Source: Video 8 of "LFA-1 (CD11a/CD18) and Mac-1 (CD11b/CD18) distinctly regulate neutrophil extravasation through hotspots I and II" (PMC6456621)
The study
The authors use two-photon microscopy in living, anaesthetised mice to film neutrophils leaving blood vessels of the exposed cremaster muscle, and study the integrins LFA-1 (CD11a/CD18) and Mac-1 (CD11b/CD18) in these cells.

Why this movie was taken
It follows the two LFA-1 subunits during transendothelial migration, in knock-in mice carrying CD11a-mYFP and CD18-mCFP, with the vessel stimulated by the bacterial peptide fMLP. Two panels show the same field: left, CD18-mCFP (cyan); right, CD11a-mYFP (yellow). Red in both is Alexa 594 anti-CD31 antibody, marking the endothelial cell border. Panel identity is inferred from the colours and caption. Overlap with red changes the apparent colour; no ratio panel is shown. Imaging is described as two-dimensional. The printed clock runs from 0 to 122 s over 287 frames (about 0.43 s apart if evenly spaced). Scale bar 10 µm. Which side of the red layer is the vessel lumen is not labelled.

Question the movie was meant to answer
Where are CD18 and CD11a in a neutrophil at the endothelial layer, and do their intensities or distributions change over time as the cell moves or changes shape?

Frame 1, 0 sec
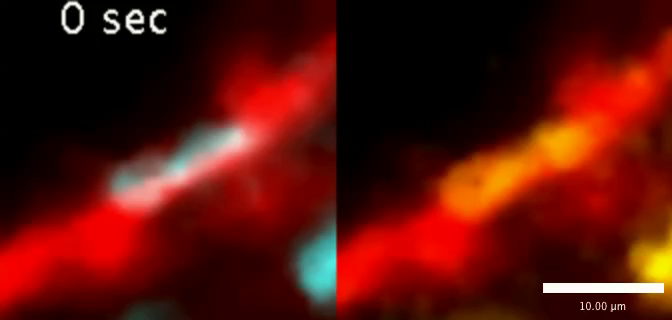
Neutrophils leave the blood by gripping the endothelium with β2 integrins, then squeezing through or between its cells. LFA-1 pairs CD11a with CD18 and binds endothelial ICAMs. fMLP, sensed by neutrophil formyl-peptide receptors, is known to drive polarisation, inside-out integrin activation and release of granule-stored Mac-1 to the surface. CD18 is also part of Mac-1, so CD18-mCFP reports the whole β2 pool, while CD11a-mYFP reports LFA-1 alone. A divergence between them could therefore reflect Mac-1, although neither tag reads integrin conformation. The experiment asks whether the two subunits redistribute or change in amount as the cell crosses.

At the start, one neutrophil is already closely engaged with the endothelium, stretched about 13 µm along the CD31 layer, with a rounded lobe at one end joined to a narrower body. Both subunits span the cell, and in both the signal is centred about 1 µm to one side of the CD31 line. The cell could be crawling on that face, beginning to squeeze through, or, if that side is tissue, already flattened beneath the endothelium; a still frame shows neither direction nor stage. Overlapping CD31 signal makes local enrichment uncertain. Another cell, away from the layer and bright for both subunits, is probably a second neutrophil; whether it is in tissue or lumen is unknown.

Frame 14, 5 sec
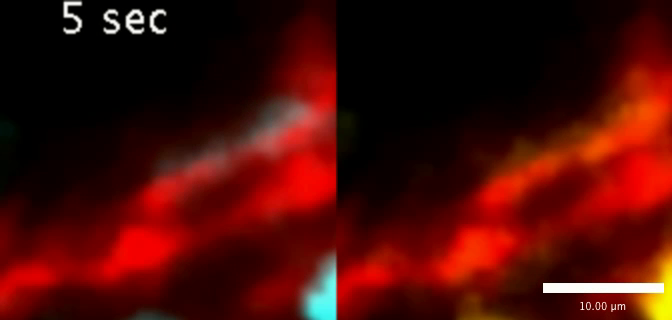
The neutrophil keeps hold of the endothelium with no lasting change of shape. Its lobe looks slender at 3 s but is full again by 4 s, with the lower end varying only between about 3 and 4 µm across. Such brief thinning, shared with the CD31 image, fits a changing optical section better than actin-driven spreading. Both subunits stay centred about 1 µm to one side of the CD31 line.

At 5 s, neutrophil and endothelium shift abruptly together by nearly 3 µm. Neutrophils usually crawl at roughly 10 µm per minute, so the tissue moved, not the cell along it. CD31 outlines two strands around a dark space, first seen at 3 s. It could be a vessel lumen, or a gap between endothelial layers entering the plane; the movie does not show that the neutrophil opened it.

CD18 and CD11a both look weaker along the cell at 5 s, most likely because less of it lies in focus. Neither subunit clearly diverges, and passage through the layer is not visible.

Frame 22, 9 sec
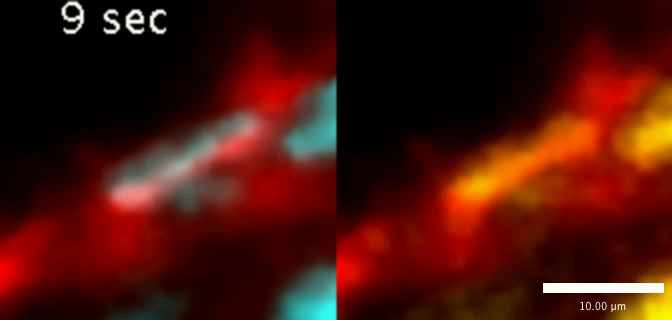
The neutrophil stays spread along the endothelium, still about 13 µm long, with no clear advance along it. Both β2 subunits brighten together within about a second, too quickly for new integrin synthesis and most simply explained by the cell returning to focus. This supports the earlier focus explanation and gives no sign of Mac-1 separating from LFA-1.

A fainter CD18-positive patch, with weak CD11a, appears across the CD31 strand from the main body by about 6 s. It could be part of this neutrophil that has passed the junction, but no connecting neck is visible. Relative to the cell, the patch shifts roughly 5 µm along the strand in under 3 s, faster than usual crawling, so a second cell slipping past or a changing optical section is at least as likely.

Another bright neutrophil enters beyond the upper end of the cell, shifting in the same direction. If flow carries both, that side would be lumen, but this is a guess while the tissue keeps jolting.

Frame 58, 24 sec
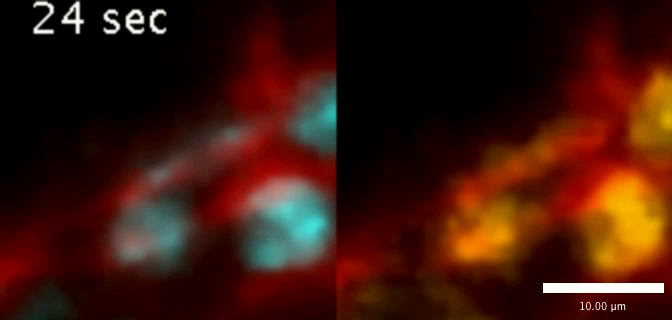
Neutrophils travel through the space between the two CD31 strands while the anchored neutrophil keeps its long, flat body in place. The small patch seen at 9 s slides on past the anchored cell's lower end, then along the lower strand, and leaves by about 14 s at roughly 3 to 4 µm/s. It was therefore a separate cell, or part of one, not this neutrophil's emerged front.

The neighbour at the upper end then follows. From about 15 s it enters between the strands as a CD31-overlapped lobe, moves about 13 µm beneath the anchored cell in 9 s, and is the smaller rounded body beside its lower end at 24 s. A larger neutrophil, bright at the upper end from 18 s, has also entered the space by 24 s. The shared direction makes this space probably a lumen with slow flow or rolling cells. In the larger cell, CD18 and CD11a are patchy together, brighter on the same side.

The anchored cell dims in CD18 and CD11a, but CD31 dims too, so selective loss of LFA-1 is not indicated. The tissue jolts the same way for a single frame about every 2 s, most likely with the animal's breathing, so brief shifts and dimming here are probably not cell behaviour.

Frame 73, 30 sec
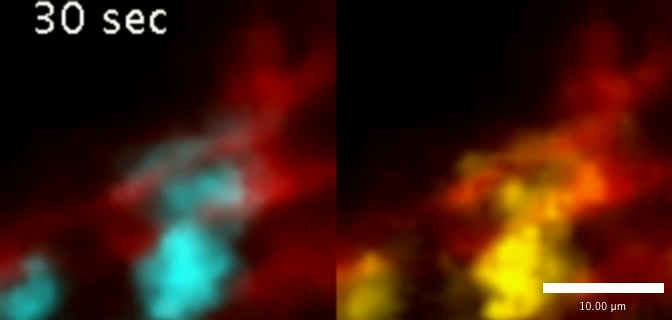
Several neutrophils keep sliding past the anchored cell through the space between the CD31 strands. Over 6 s the two rounded neutrophils and the upper neighbour each travel roughly 10 µm in the same direction, while the flat cell and nearby CD31 strands hold position, so tissue drift alone cannot explain it. At about 1.5 to 2 µm/s they outpace crawling, yet are far slower than ordinary rolling, which averaged about 60 µm/s in chemokine-treated cremaster (PMC3603207). Neutrophils on E-selectin with ICAM-1 roll at about 1.5 µm/s in flow chambers (PMC5098908), so integrin-braked slow rolling fits, as would sluggish flow. Either strengthens the guess that lumen lies beneath the flat cell's strand.

The neighbour enters the space between the strands, is drawn out by 28 s and ends abutting the larger neutrophil. This may be deformation in a narrow space or overlap of two cells; the joined signal does not show a neck through endothelium. Its CD18 and CD11a are brightest at 25 to 27 s, then weaken together, while both brighten in the larger cell, so focus remains the simplest explanation and LFA-1 does not visibly diverge from the β2 pool.

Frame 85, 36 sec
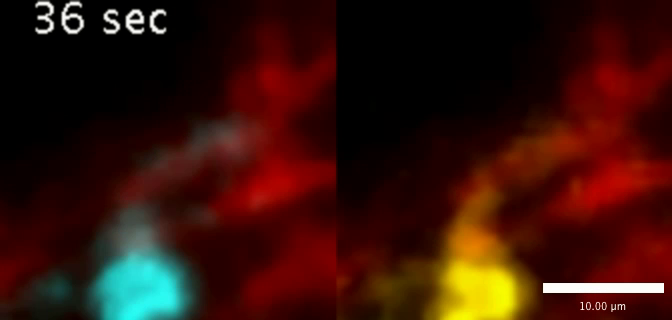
The rounded neutrophils keep sliding away from the anchored cell, clearing the space between the two CD31 strands. The smaller lobe and the larger body move together about 5 to 6 µm in 6 s, slower than before but still faster than usual crawling. At 33 to 34 s a waist joins them, with CD31 signal beside it. This could be one neutrophil constricted in a gap, or two touching cells. The lobe's earlier arrival as a neighbour favours two, but their shared movement makes a single deformed cell more plausible than I allowed.

Between 34 and 36 s the smaller lobe dwindles to a dim, CD31-overlapped knob, as a retracting tail would, although leaving focus would look the same. The flat cell remains on its strand as a thin, curved band, so its adhesion probably holds.

All the neutrophils dim at 32 s in CD18 and CD11a, and the paired lobes recover within a second, which points to focus again. Lasting separation of LFA-1 from the β2 pool is not evident.

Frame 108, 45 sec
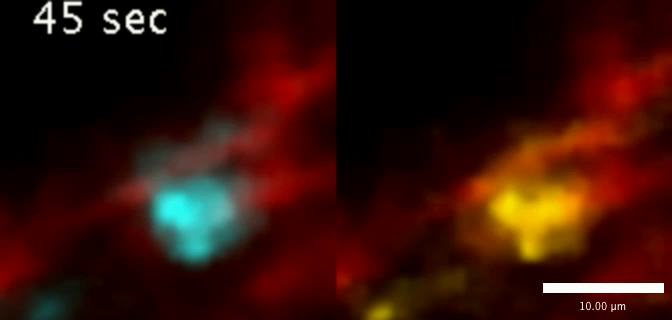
Neutrophils keep travelling past the anchored cell, and a fresh one now follows the same route. The earlier pair leaves, and by 39 s it shows two similarly bright lobes side by side; this favours two cells and weakens my retracting-tail reading at 36 s. The newcomer enters at the upper end of the flat cell around 41 s and is beneath its middle by 45 s, covering about 10 µm in the last 3 s. That is far faster than crawling, and the repeated direction makes slow flow or rolling in a lumen between the strands more likely.

The flat neutrophil holds its place at about 13 µm. At 37 to 41 s its CD18 and CD11a still lie a little over 1 µm outside the CD31 strand, away from the passing cells, much as at the start. If lumen is below, the cell has probably been largely abluminal, flattened beneath the endothelium, throughout, though the offset is near the resolution limit.

The newcomer's subunits dim and recover together as it passes CD31-rich endothelium, so LFA-1 does not clearly diverge.

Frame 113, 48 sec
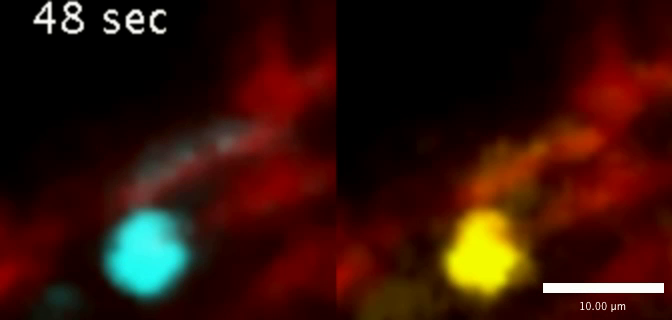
The travelling neutrophil rounds up as it slides clear of the anchored cell, which holds its place. Over this interval it moves about 5 µm, roughly 2 µm/s, and its broad, irregular profile of about 8 to 9 µm becomes a compact body near 7 µm. A cell leaving a tight, CD31-lined space could recoil this way under cortical tension, although a new optical section through it could look similar. The speed and repeated route still favour rolling or slow flow in a lumen beneath the strand.

The flat neutrophil's CD18 and CD11a both lie about 0.9 µm outside the CD31 strand, no farther than before. This keeps the guess that much of it is already abluminal, flattened against the vessel wall, but adds no evidence of movement, and no part is seen passing through.

In the travelling cell, CD18 and CD11a fluctuate together and are bright and widespread by 48 s. Such rapid shared changes suggest focus, not new integrin or selective LFA-1 movement.

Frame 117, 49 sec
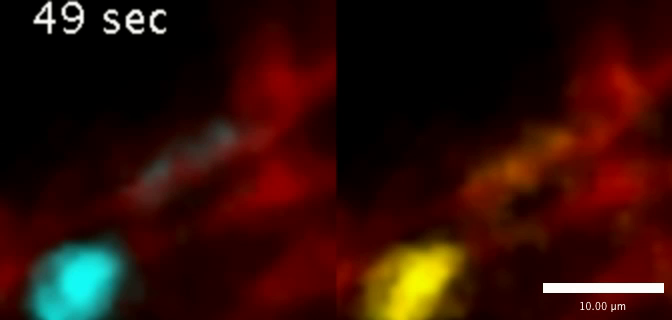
The travelling neutrophil keeps moving away from the anchored cell, now partly leaving the field. It covers about 6 µm in roughly 1.7 s, at least as fast as before, so slow flow or rolling still fits better than crawling. A brief sideways jolt shifts both cells and the endothelium together, then reverses, as breathing would. The compact shape at 48 s broadens again within a second, which weakens my recoil reading and favours a changing optical section.

As the cell dims with the jolt, CD18 and CD11a both show a brighter core within a weaker body. LFA-1 is therefore probably concentrated there with the β2 pool, perhaps in a membrane fold or polarised patch, although uneven focus could produce the same pattern. CD11a looks more elongated than CD18 at 49 s, too briefly to show separation.

The flat neutrophil holds its place but dims in both subunits. Their signal stays centred about 1 µm outside the CD31 strand, so the abluminal guess stands unchanged.

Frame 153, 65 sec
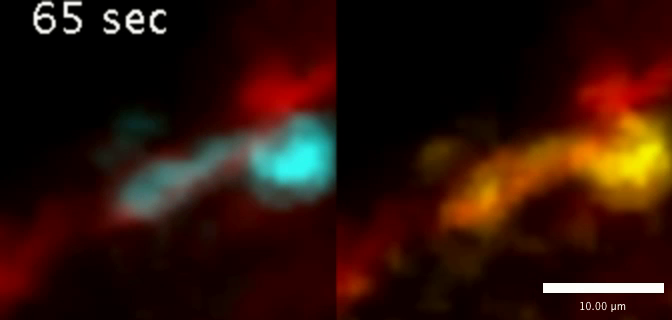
The anchored neutrophil keeps its grip while another arrives on the same side of the endothelium as the earlier travellers. The previous cell leaves by about 53 s. From 53 to 57 s a different neutrophil, more than 10 µm below the strand, travels the same way at about 1.5 µm/s; such slow movement so far from this wall favours sluggish flow, or rolling on another part of the vessel. The newcomer becomes clear near the upper CD31-rich region at 60 s and abuts the flat cell's upper end by 65 s. It covers about 3 µm in the last 2.6 s, slower than the last traveller but still faster than usual crawling. This fits rolling, perhaps slowed by contact, though no firm arrest is visible yet.

The flat cell stays about 13 µm long, but its lower end broadens and brightens in both subunits after the dim moment at 54 s. Its signal is now centred within about 0.5 µm of the CD31 line, and CD31 flanks that end on both faces, so it may lie within the endothelial layer instead of wholly outside. A faint CD18-positive patch, with weaker CD11a, recurs just outside it from about 57 s. This could be an abluminal protrusion, although an out-of-focus cell is possible; it is too dim to judge the subunits' balance.

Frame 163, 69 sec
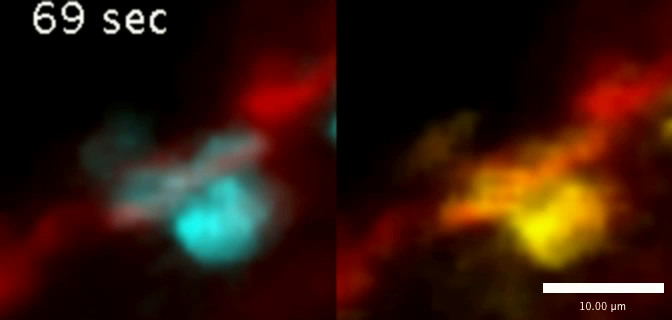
The newly arrived neutrophil does not arrest on the anchored cell, so any slowing by contact was brief. It slides about 8 µm past it in 4 s, slowly at first, then at about 2 µm/s or more, with one hesitation that coincides with a small tissue shift. Its subunit-rich patch, toward the trailing side near 66 s, is on the leading side away from the endothelium by 69 s. A cell turning over as it rolls on that strand would carry a patch this way, although changing focus could also do so. CD18 and CD11a brighten there together, as expected if the patch is LFA-1-rich.

The flat neutrophil keeps its grip. A waist briefly divides it at 68 s, and CD31 then runs between parts of its signal, so it may straddle the endothelial border. The patch just outside has broadened to about 6 µm in CD18 and now nearly meets the body, which strengthens the abluminal-protrusion guess. Its CD11a is fainter and narrower, but too weak to establish separation from CD18.

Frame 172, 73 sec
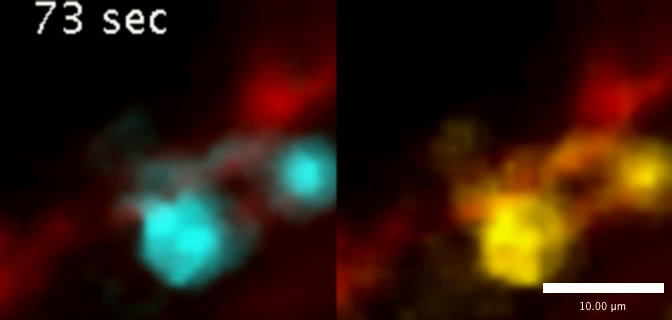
The travelling neutrophil slows as it reaches the anchored cell's lower end, moving only about 4 µm in 4 s and most of that before 71 s, once the tissue jolt at 70 s is discounted. Stronger adhesion to endothelium or to the flat neutrophil could brake a rolling cell this way, as could weaker flow, but it is not yet firmly arrested. Its β2-rich patch stays mostly on the leading side at 71 to 72 s, which gives little support to my turning-over reading. CD11a and CD18 dim together at 72 s and recover by 73 s, so LFA-1 does not separate from the pool.

Another neutrophil arrives along the same route and abuts the flat cell's upper end by 73 s. A CD31-bordered dark space appears between them, perhaps an endothelial fold or gap, though a focus shift could reveal it.

The flat cell holds its place but dims. The patch outside keeps its brightness until the tissue jolt at 72 s, then dims in both subunits along with the cells, so this looks like lost focus, not a retracting protrusion. Its CD11a is at times as broad as its CD18, which weakens any subunit difference there.

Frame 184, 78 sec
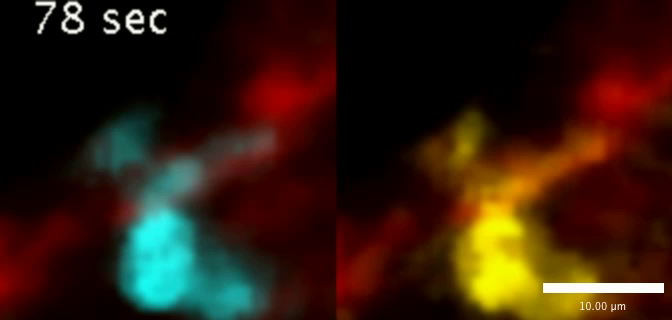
The slowed neutrophil now holds beside the anchored cell's lower end, shifting only about 2 µm in 5 s while the newcomer travels about 12 µm past it. That makes weaker flow a poor explanation for its braking and favours adhesion to endothelium or to the flat neutrophil, though it is not fully still. The newcomer touches it at about 75 to 76 s, swings around its side away from the endothelium and leaves at 2 to 4 µm/s. Meanwhile the held cell narrows to about 6 by 8 µm, long axis away from the strand, perhaps squeezed by its neighbour or pulled against its attachment.

The CD31-bordered dark space vanishes as the newcomer moves off, so a persistent endothelial gap is unlikely. The outer patch recovers and then exceeds its earlier brightness in both subunits, enlarging until it nearly meets the flat cell's lower end. This outlasts the jolts, so it is the first sustained growth there and strengthens the abluminal-protrusion guess, without a resolved neck.

In the held cell, CD18 and CD11a stay similarly patchy, so LFA-1 still does not separate from the β2 pool.

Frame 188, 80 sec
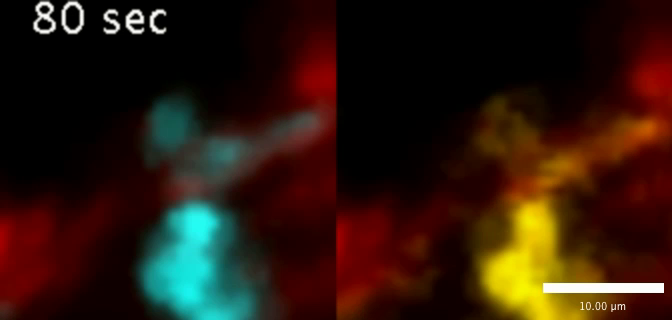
The slowed neutrophil keeps its place beside the anchored cell for most of this interval while its neighbour slides on toward the edge of the field, further support for adhesion as the brake. At 80 s a jolt carries the flat cell and CD31 landmarks about 4 to 5 µm, but the held cell follows less, and a narrow CD31-containing gap of 1 to 2 µm opens between them. Its hold may be compliant or loosening, though one displaced frame cannot establish detachment.

The outer patch nearly meets the flat cell's lower end at 79 s, then shifts with it and the endothelium through the jolt. It is therefore probably anchored there, as an abluminal protrusion would be, although a separate neutrophil lodged in tissue would move the same way.

The flat cell brightens in both subunits around 79 s and fades by 80 s, fitting focus. In the held cell, CD18 and CD11a share a bright central ridge with dimmer flanks, so LFA-1 still tracks the β2 pool.

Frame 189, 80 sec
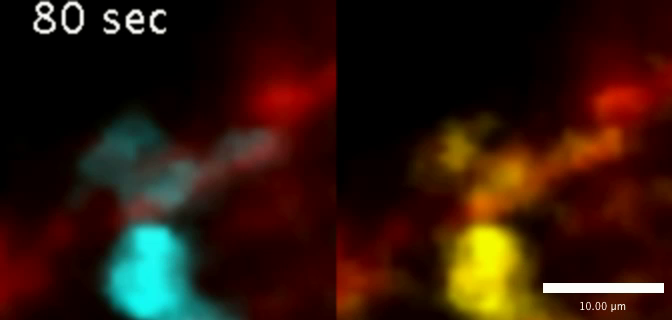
The slowed neutrophil probably still grips its neighbour or the endothelium, because it returns with them as the tissue springs back from the last jolt. In roughly half a second the anchored cell and CD31 landmarks move about 4 µm back to where they were, the held cell moves with them, and the CD31-containing gap between the two cells does not clearly widen. The jolts recur about every 2 s in the same direction, as breathing would produce, which weakens my earlier suggestion that the hold was loosening. Weak CD11a signal overlaps CD31 in that gap, but it could be blurred signal from either cell and does not establish a neck.

The outer patch travels with the anchored cell again, and its CD18 now nearly merges with that cell's lower end. An abluminal protrusion remains plausible, although the dimmer CD11a between patch and body leaves continuity uncertain.

The held cell's upper part looks rounder and more evenly bright in both subunits, most likely because the jolt changed the optical section. LFA-1 still follows the β2 pool.

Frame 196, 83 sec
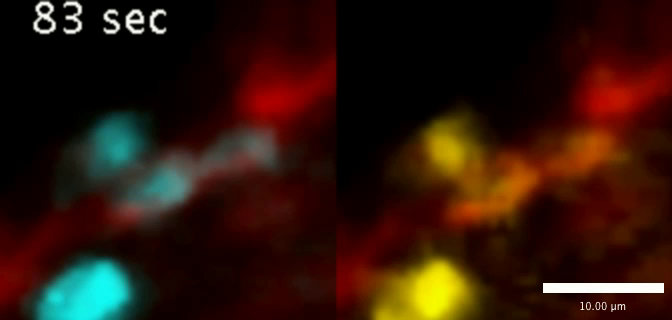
The slowed neutrophil finally lets go of the anchored cell's lower end. It stays close until 81 s, then slides about 5 µm away in roughly 2 s, its long axis swinging from across the strand to nearly along it, and is leaving the field by 83 s. The anchored cell and CD31 strand shift much less, so tissue motion alone cannot explain this. For about 10 s before release it only crept at roughly 0.5 µm/s, far slower than its neighbours. That fits transient, yielding adhesion failing under flow or contact, and revises my last note's view that the grip was probably intact.

The anchored cell persists as two lobes joined by a narrow middle, its larger lower lobe bordered by CD31 and now centred on the CD31 line. This could be a body constricted within the endothelial layer. The outer patch stays beside it and becomes more compact, brightening in both subunits; CD11a bridges them briefly at 81 s but not consistently, so an abluminal protrusion remains unproven.

CD18, CD11a and CD31 dim together at 82 s and recover, pointing to focus. A notch in the departing cell at 81 s lacks both subunits, so LFA-1 matches the β2 pool there. In the outer patch, CD11a stays lower relative to CD18 than in the anchored lobe or the departing cell, although the patch is dim.

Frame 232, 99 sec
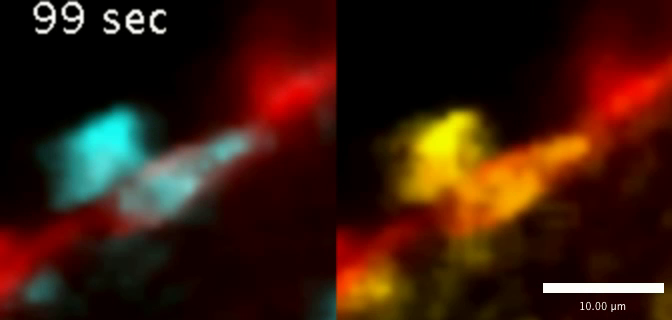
The cell outside the endothelium, or the part of a cell there, expands over these 16 s while the anchored neutrophil keeps its hold. The outer patch fills out from a compact core of about 5 µm with a dim flank to an angular body of about 8 to 9 µm, roughly doubling its total CD18 and CD11a. The gradual growth, with CD31 landmarks fairly steady between breathing jolts, fits actin-driven spreading of an emerged front, though slow focus drift or a separate tissue neutrophil spreading there remains possible.

The anchored lower lobe stays bordered by CD31 and does not shrink as the patch grows, so transfer of cell body through a pore is not shown. The two nearly touch at 99 s, but no continuous neck is resolved. On the luminal face a short tail shows below the lobe by 91 s, and from 92 to 96 s a CD18-positive body only 1 to 2 µm wide, weakly positive for CD11a, moves away from it along the usual route at about 1 µm/s. It may be a shed piece of tail, or the edge of a cell passing out of focus.

Both subunits are strongest in the same far part of the patch. Even so, CD11a relative to CD18 is some 10 to 25% lower there than in the lobe or in earlier passing cells of similar brightness, and stays so as the patch grows. That could mean proportionally more Mac-1, but depth or display scaling could contribute.

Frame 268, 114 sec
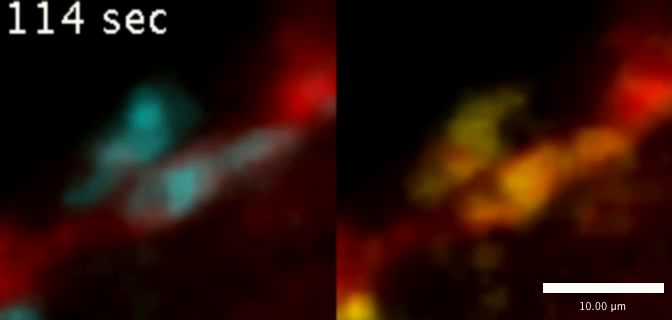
The cell, or part of a cell, outside the endothelium stops filling out and reshapes, while the anchored neutrophil keeps its grip as an unshrunken lobe and thin extension. The outer body narrows from about 9 to 6 µm across, and by 109 to 111 s one end tapers toward the endothelium, while its area hardly changes. Polarisation along the outer vessel wall would look this way, as would a different slice through it. CD31 signal overlaps its nearer part by 111 s, but a CD31-lined gap at 114 s and no resolved neck make a separate neutrophil more plausible than I allowed.

Everything dims at 104 s and recovers, so that is focus. The outer body's later fading in both subunits is more its own, since the anchored cell is still bright at 111 s; thinning or leaving the plane fits better than integrin loss.

Both subunits partly outline the anchored lobe at 106 to 111 s, as surface LFA-1 would, then share an off-centre patch at 114 s. A notch in the outer body's CD11a retains faint CD18 at 114 s, too brief and dim to read alone. The outer body's lower CD11a relative to CD18 persists through its fading and reshaping, however, so a modest, lasting difference from the lobe is likely. A Mac-1-richer pool would explain it, but so would a separate cell with less LFA-1.

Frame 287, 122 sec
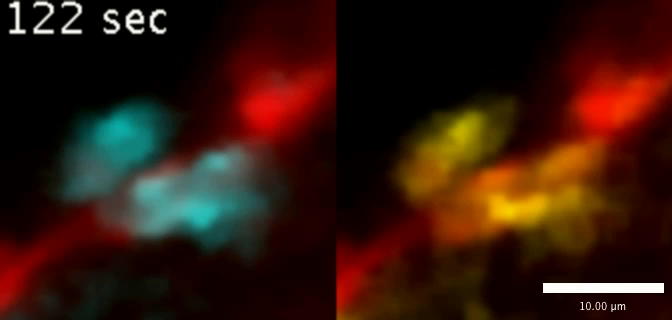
The anchored neutrophil still holds the endothelium as another rolls or flows past on the presumed luminal side. The newcomer appears at the upper CD31-rich region at 120 s, lies along the thin extension at 121 s and reaches the lobe by 122 s, about 10 µm in 2 to 3 s. The flat cell and CD31 strand barely move, so the same route in the same direction again supports lumen there.

At 115 to 118 s both subunits partly outline the lobe around a dimmer centre, and CD31 borders it. This fits surface LFA-1 on a cell lodged in the endothelial layer. At 122 s CD18 and CD11a are brightest where the newcomer meets the lobe; overlapping membranes could explain this without integrin clustering.

The outer body recovers its breadth and both subunits by 115 s, and the CD11a notch closes, so my thinning suggestion and the notch itself look like focus. Its CD11a nevertheless stays lower relative to CD18 than the lobe's. A CD31 band about 1.4 µm outside the lobe's centre still lies between the two, so the movie ends without a demonstrated crossing, but with a modest difference in LFA-1 share on the tissue side that could reflect Mac-1 or a different cell.

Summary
Neutrophils leave blood by using β2 integrins to grip endothelium, then squeezing through or between its cells. Here, one neutrophil stays flattened along the CD31 layer for all 122 s, about 13 µm long early on, with little net advance. For roughly the first minute both subunits lie about 1 µm on the far side of CD31 from the passing cells, so it was probably already largely beneath the endothelium. By 80 to 83 s it has two lobes joined by a narrow middle, centred on the CD31 line, and may be lodged within the layer. Other neutrophils repeatedly pass on one side (6 to 53, 58 to 86 and 120 to 122 s), mostly at 1 to 4 µm/s in one direction. That is too fast for crawling and far below ordinary cremaster rolling of about 60 µm/s (PMC3603207), suggesting slow rolling or sluggish flow in the lumen. One creeps beside the anchored cell from about 71 to 81 s, then leaves. Across the layer, a faint β2-positive patch recurs from about 57 s, grows steadily from about 75 s into a body of 8 to 9 µm by 99 s, and is still present at 122 s. It may be the anchored cell's emerged front, but CD31 signal between them and the lack of a resolved neck leave a separate neutrophil possible.

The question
The movie answers this partly. CD18 and CD11a both span the anchored cell, partly outline its lobe at 106 to 118 s, and occupy the outer body. In the lobe their ratio varies little between early and late frames. In the outer body CD11a relative to CD18 is some 10 to 25% lower from about 80 s to the end, compared with the lobe and with passing cells of similar brightness. A companion CD11b/CD18 movie showed no matching drop between its luminal and tissue sides, so a larger Mac-1 share there is possible, though different cells, depth and display scaling prevent a firm conclusion. Shared brightening alone cannot say how much of the β2 pool is LFA-1, since CD11b and CD18 also vary together. Many rapid changes follow single-frame jolts about every 2 s, most likely breathing. CD31 overlap obscures contact-site enrichment, neither tag reads activation, and growth of the outer body does not show integrin moving through the layer.

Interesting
The outer body has less CD11a relative to CD18 than cells in the lumen. LFA-1 may give way to Mac-1 after crossing, or this may be another cell with less LFA-1. Confidence is moderate for the difference, low for the cause. Follow single cells across the wall with calibrated CFP/YFP ratios in both CD11a and CD11b reporter mice.

A passing neutrophil slows to about 0.5 µm/s for roughly ten seconds beside the anchored cell, while another slips past at 73 to 78 s. The anchored cell, or activated endothelium beneath it, may slow newcomers. Confidence is moderate for transient adhesion, low for the partner. Compare pauses at occupied and empty sites, with and without blocking L-selectin, PSGL-1 or ICAM-1.

The outer body enlarges while the anchored lobe does not shrink. It could be an abluminal protrusion fed from outside this plane, or another neutrophil sharing a preferred exit site. Confidence is moderate for growth, low for identity. Photoconvert one cell and image in three dimensions with a nuclear label to test continuity.

